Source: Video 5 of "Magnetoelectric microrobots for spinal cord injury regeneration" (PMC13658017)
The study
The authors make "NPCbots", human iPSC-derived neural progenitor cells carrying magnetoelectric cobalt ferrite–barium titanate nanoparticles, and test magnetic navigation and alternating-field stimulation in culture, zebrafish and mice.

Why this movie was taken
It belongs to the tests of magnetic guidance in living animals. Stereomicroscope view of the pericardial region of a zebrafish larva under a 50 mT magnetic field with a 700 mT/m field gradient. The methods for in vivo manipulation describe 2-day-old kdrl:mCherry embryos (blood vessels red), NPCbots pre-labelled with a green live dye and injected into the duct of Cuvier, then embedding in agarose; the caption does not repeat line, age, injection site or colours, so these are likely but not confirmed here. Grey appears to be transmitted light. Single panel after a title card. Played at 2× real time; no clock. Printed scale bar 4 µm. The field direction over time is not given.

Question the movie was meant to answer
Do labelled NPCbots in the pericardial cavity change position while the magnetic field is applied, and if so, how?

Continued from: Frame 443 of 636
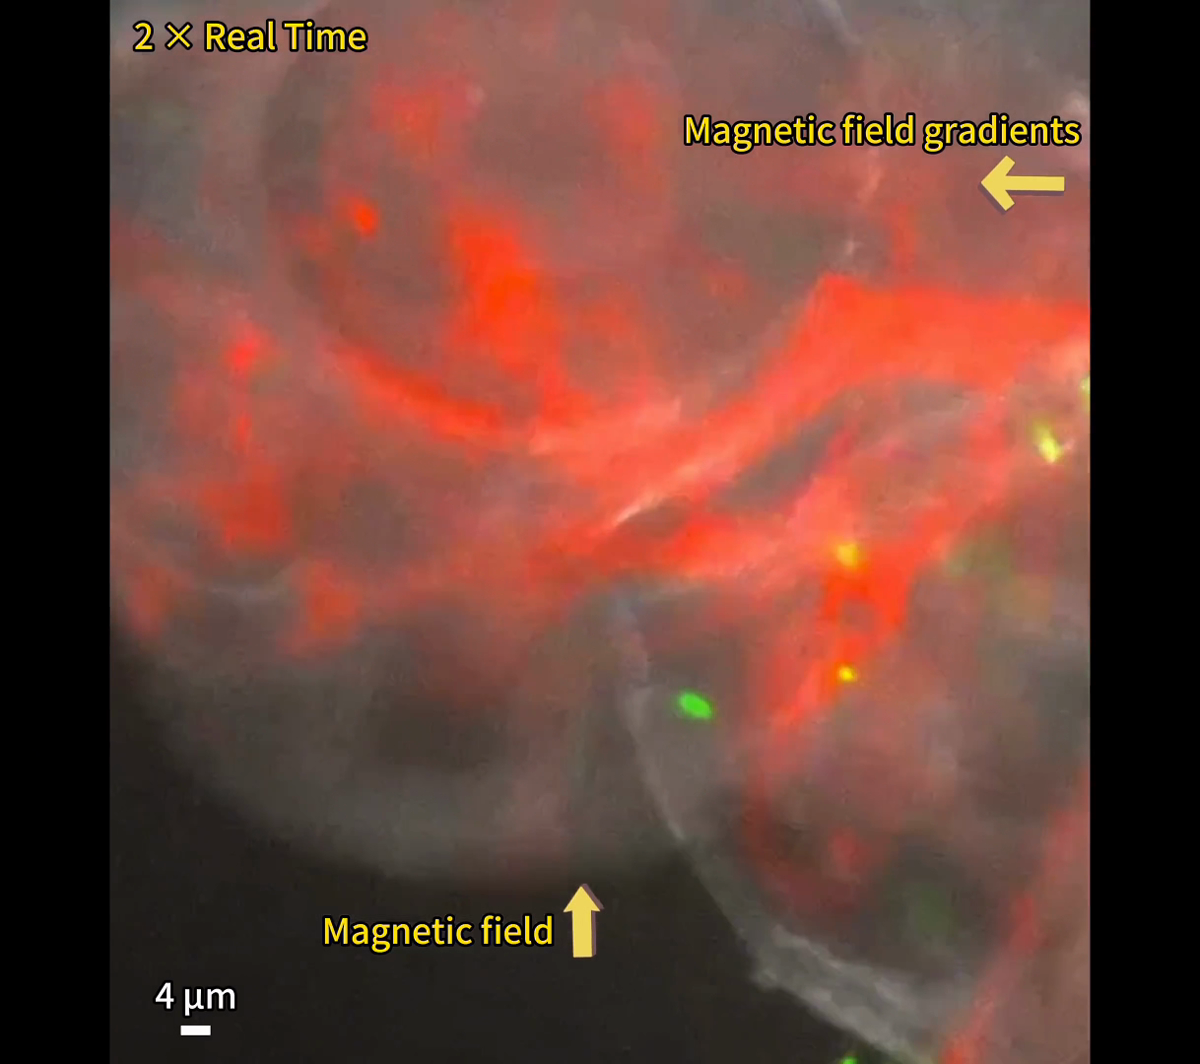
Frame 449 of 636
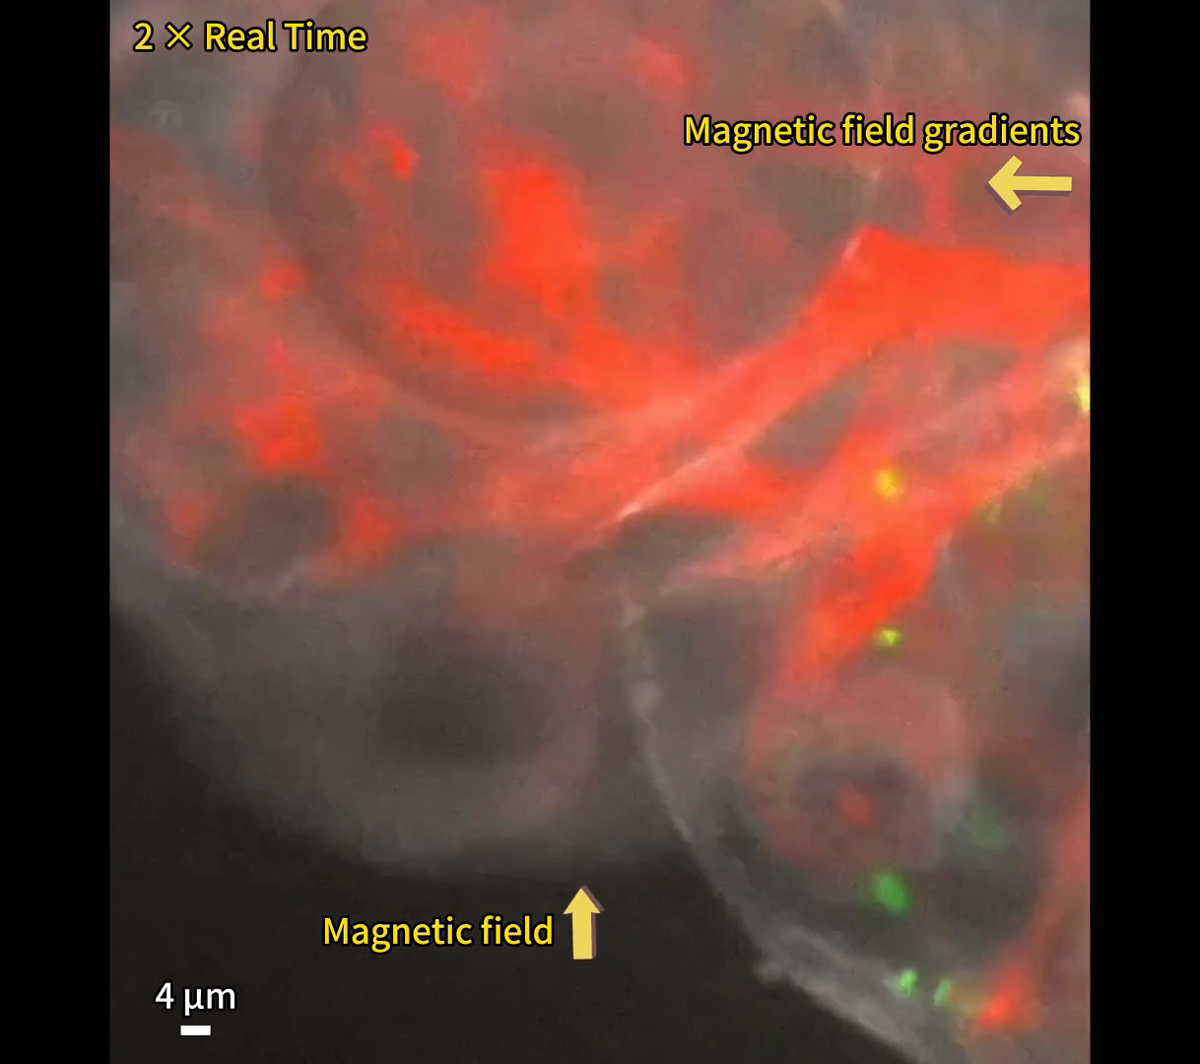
A labelled body like the joined NPCbots, probably the same pair, now lies below the ventricle and is no longer near the cavity roof. Relative to the main vessels that is a ventral and tailward displacement of several of its own lengths, although the marked field still points dorsally. If the marking is current, it contradicts the steering pattern. The body is also dimmer and less sharp, so it may lie at another depth, and its identity is less certain.

The change comes in one step between images, during which vessels around the eye, held NPCbots and signal at the cavity floor all shift dorsally and tailward. The pericardial wall and eye outline shifted one image earlier, so fluorescence is now catching up with transmitted light. That staggering fits a larva or view moving during continuous recording better than two joined clips. The shift itself accounts for only part of the displacement, and in the wrong direction for a descent, but a twitch of the larva could have stirred the fluid strongly.

The ventricle is a wide, pale sac with a ring of endocardium around its tip, so it is still filled. The two held NPCbots sit slightly farther apart than before, so at least one moves with locally deforming heart tissue.

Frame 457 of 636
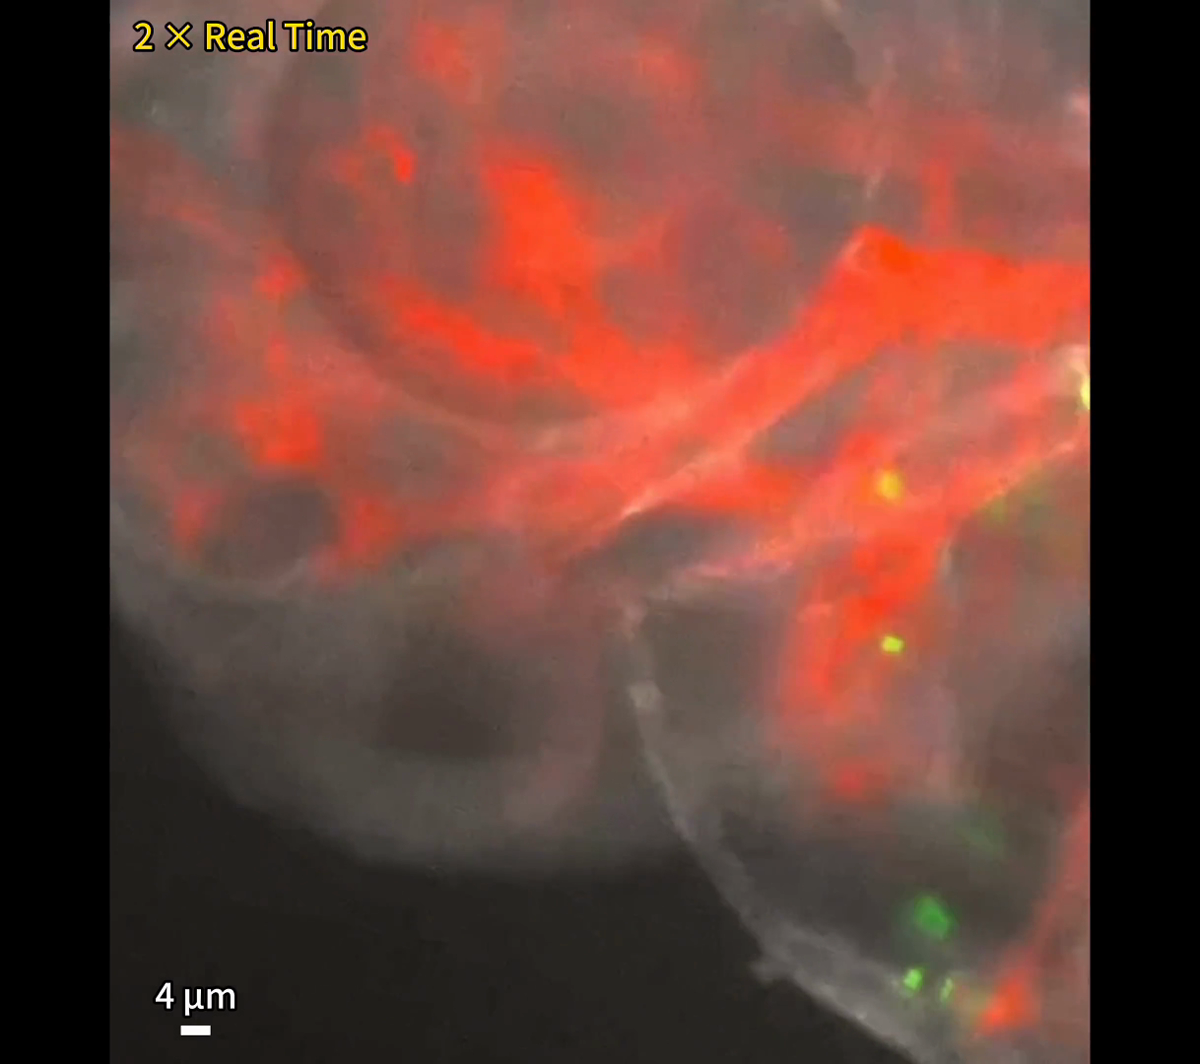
The free labelled body, probably the NPCbot pair, moves a little more than its own length, mainly tailward and somewhat ventrally, toward the labelled signal on the cavity floor. The main vessels, held NPCbots and floor signal barely shift this time, so this is real displacement within the cavity rather than movement of the larva. It extends the unexplained descent and runs against the last marked field and gradient. The markings have now disappeared, so the field may be off, changed or simply unlabelled, and this step neither supports nor refutes steering.

Meanwhile the ventricle changes from a broad, pale sac to a narrower endocardial column whose tip withdraws, consistent with emptying. The retreating tip should draw fluid dorsally behind it, yet the body moves away, so simple suction is an unlikely cause; recirculating flow, leftover motion from the larva's shift or a residual or redirected pull remains possible. Its outline also stays blurred and broad, which suggests that it now lies at a different depth.

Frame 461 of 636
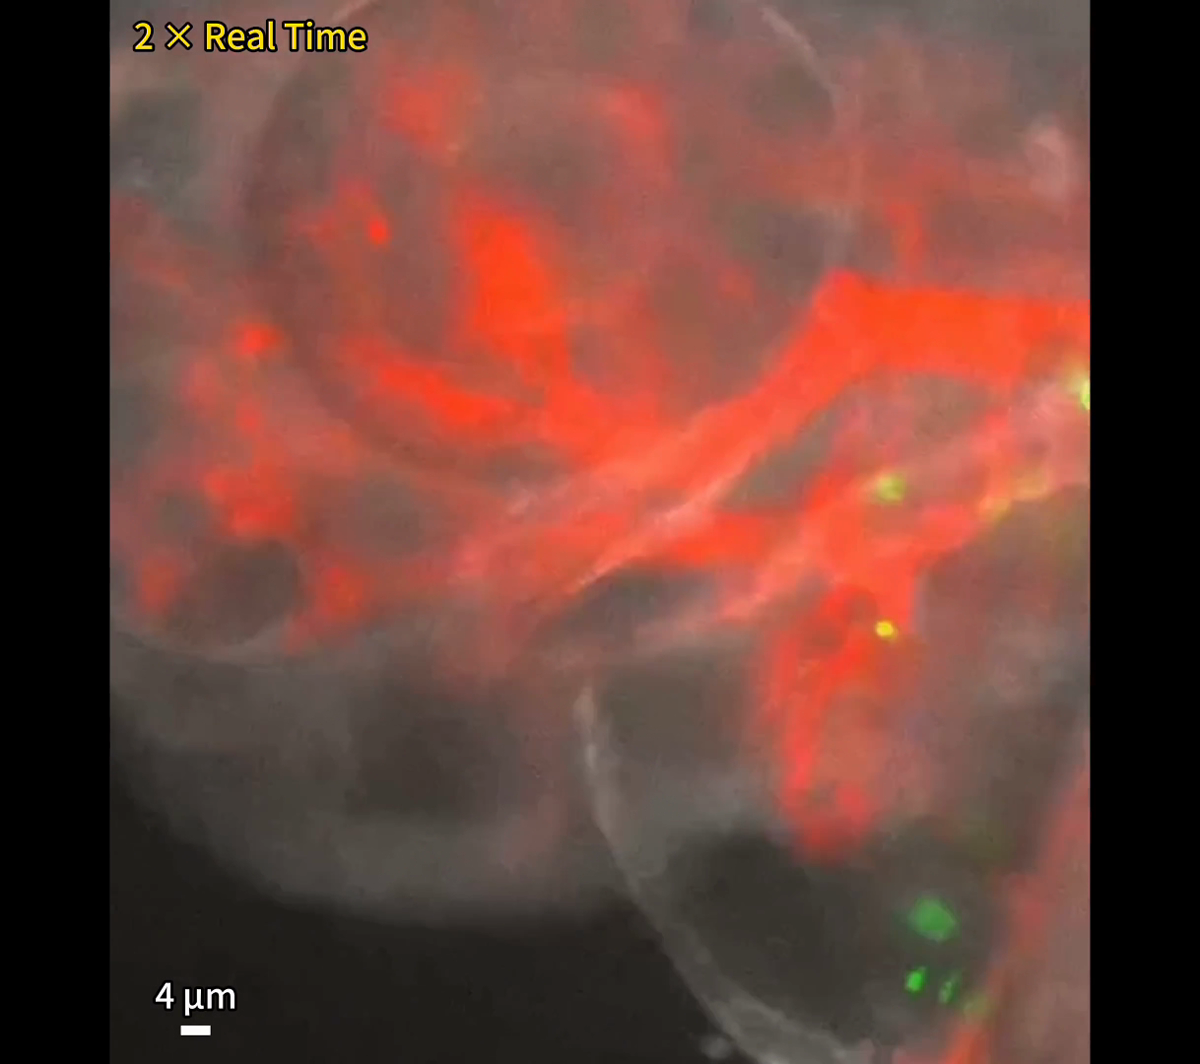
The larva's body shifts around the labelled cells, and the free NPCbot shows no independent travel. In one step the eye, its vessels and the pericardial wall all move ventrally and headward, roughly undoing the earlier jump. The shift is largest toward the head, as if the head pitched ventrally, perhaps from a twitch or slipping in its mount.

The free cell, the floor signals and the upper held NPCbot keep their places in the view. Cells attached to wall or heart should have moved with that tissue, so the NPCbot signal was probably captured at a different moment from the anatomy. Alternatively, the cavity cells are suspended and the wall slid past them. Either way, their apparent dorsal and tailward shift relative to tissue is not evidence of steering, and my assumption that the floor signals are attached there is less secure.

The ventricle's endocardium now outlines a paler interior, suggesting partial filling, but most of its tip's ventral shift matches the body's. Only the lower held NPCbot moves slightly dorsally. No field is marked.

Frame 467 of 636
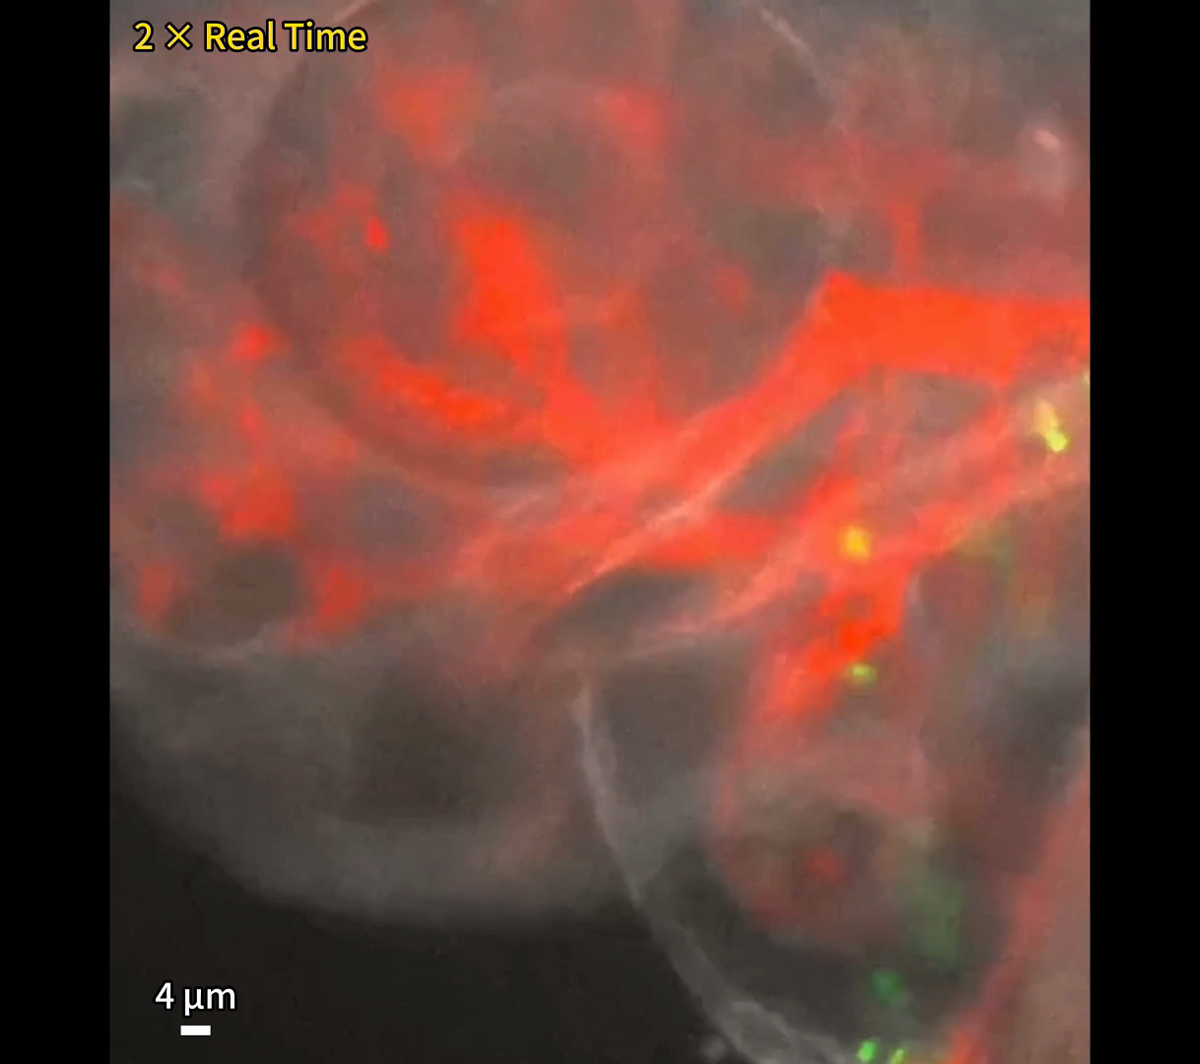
The ventricle fills: its narrow endocardial column opens into a wide, pale sac whose tip reaches well down into the cavity, while the main vessels barely move. The endocardium stays dense only toward the heart's base. A faint patch inside the sac could be folded wall, valve tissue or a trace of the earlier tip.

The free NPCbot shows no clear travel of its own. It shifts ventrally and headward by almost the same amount as the floor signals, and the held NPCbots move the same way by less. Filling alone would hardly move such scattered cells together, so the labelled signal is probably catching up with the body shift seen one step earlier. This favours separate capture over tissue sliding past suspended cells, and it makes attachment of the floor signals plausible again.

A diffuse labelled signal strengthens behind the ventricle, probably an out-of-focus NPCbot already faintly visible there. With no field marked, none of this tests steering.

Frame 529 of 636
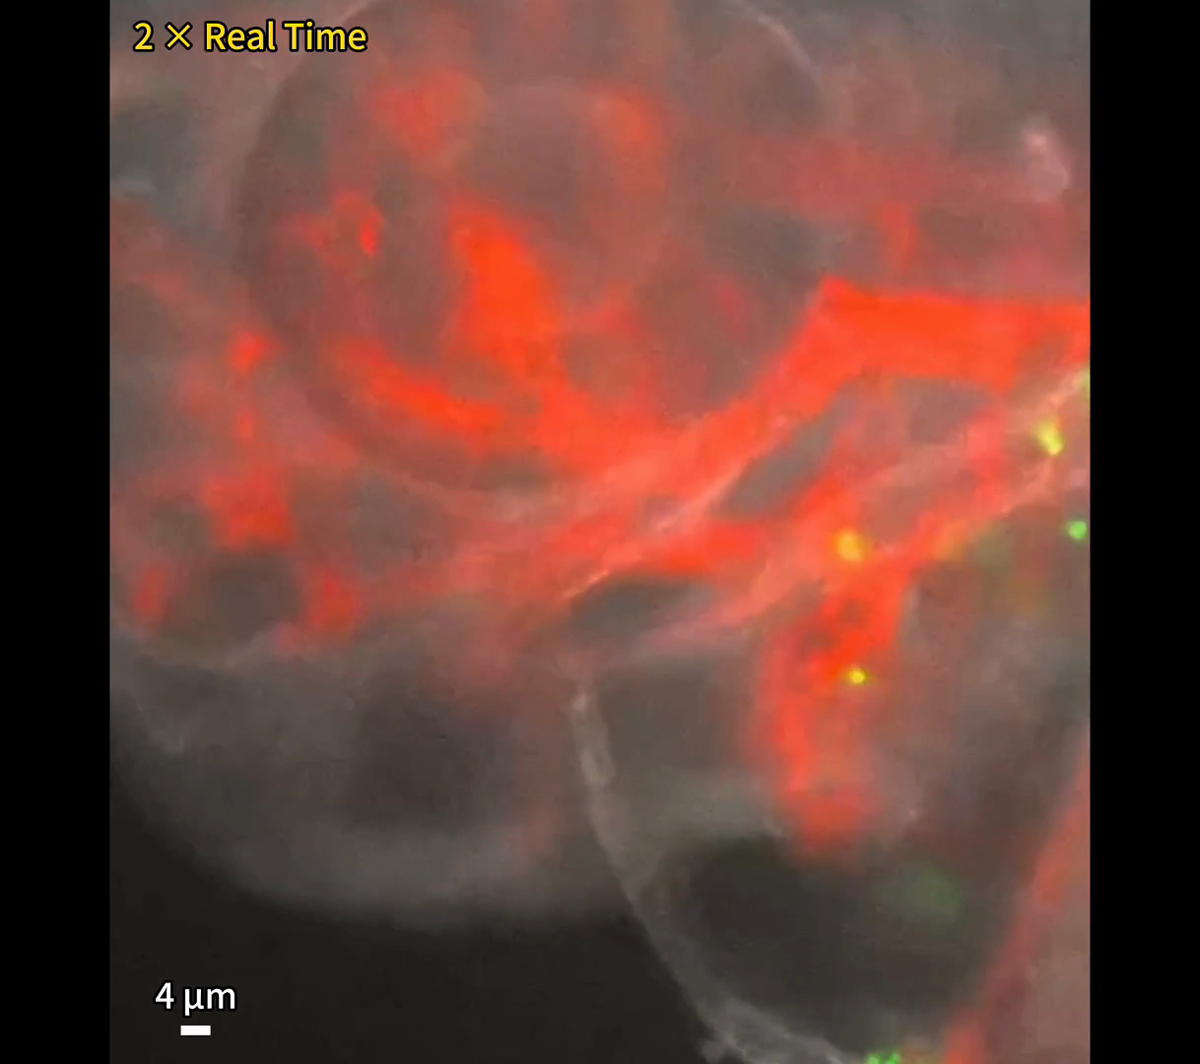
The free NPCbots are travelling widely around the heart again, much as they did before any field was marked, and the joined pair has probably come apart. The blurred body near the cavity floor lingers for one more image and is then gone, as a sharp cell appears high behind the heart. That cell barely shifts as the ventricle fills, and then a blurred cell lies lower there. Two sharp cells follow together, one in front of the ventricle's base and one under its tip, each with about half the label signal of the body that moved under the marked field. Both then leave those sites, and one cell ends far tailward and dorsal. Identities are lost between sightings, but the blur suggests movement in depth around the beating chamber.

No field is marked. If it is off, the magnetic attraction holding a pair would fade, and stirring by the heart is probably moving the cells, as it carries native proepicardial cells around the beating zebrafish heart (PMC7754311). An unmarked, changing field could produce the same roaming, and a short unmarked pause behind the heart warns against reading every hold as magnetic.

The held NPCbots, floor signals and diffuse signal behind the ventricle persist, so that last signal is probably a separate, anchored cell at another depth. The ventricle ends contracted.

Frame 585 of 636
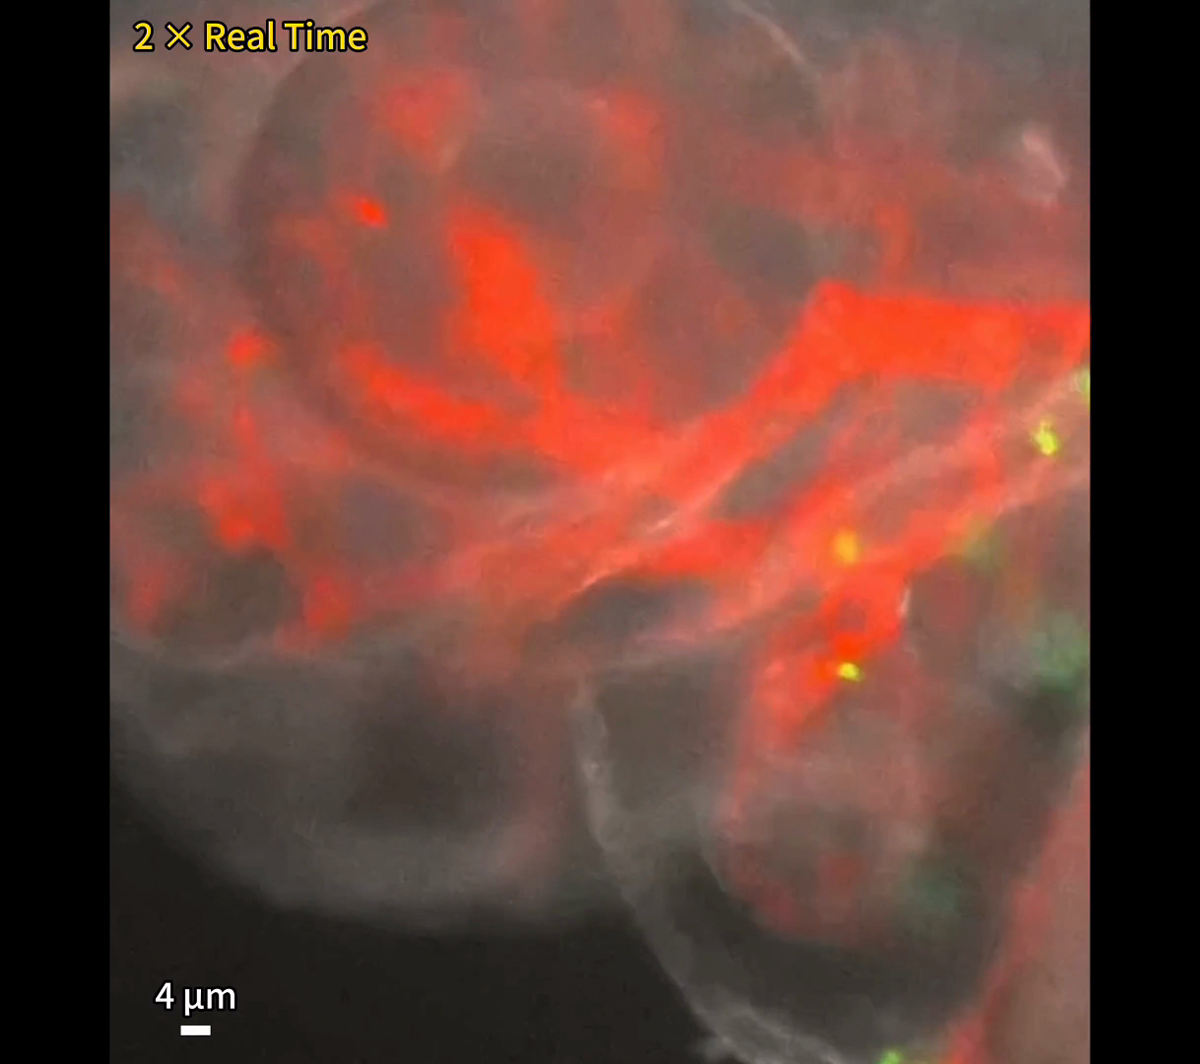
The free NPCbot behind the heart first lingers and then sinks out of sharp focus. It stays within roughly a cell length or so, high at the tailward side, as the ventricle goes from a narrow endocardial column to a wide, pale sac. It then drops ventrally, blurs into a streak and merges with a diffuse labelled patch already visible below it, so its final position is uncertain. The blur suggests that it also moves in depth.

This hold came with no field marked, so a steady position beside a beating heart is not in itself evidence of magnetic trapping: sheltered fluid, weak adhesion or an unmarked field could also pause a cell. The descent appears first in images where the ventricle looks filled and continues across a narrowed one. Successive images may come from different beats, so this cannot be tied to one phase of the heart.

The ventricle narrows and refills again by the end. The lower held NPCbot sits slightly more dorsal when it is wide, consistent with loose coupling to heart wall, while the upper one stays put.

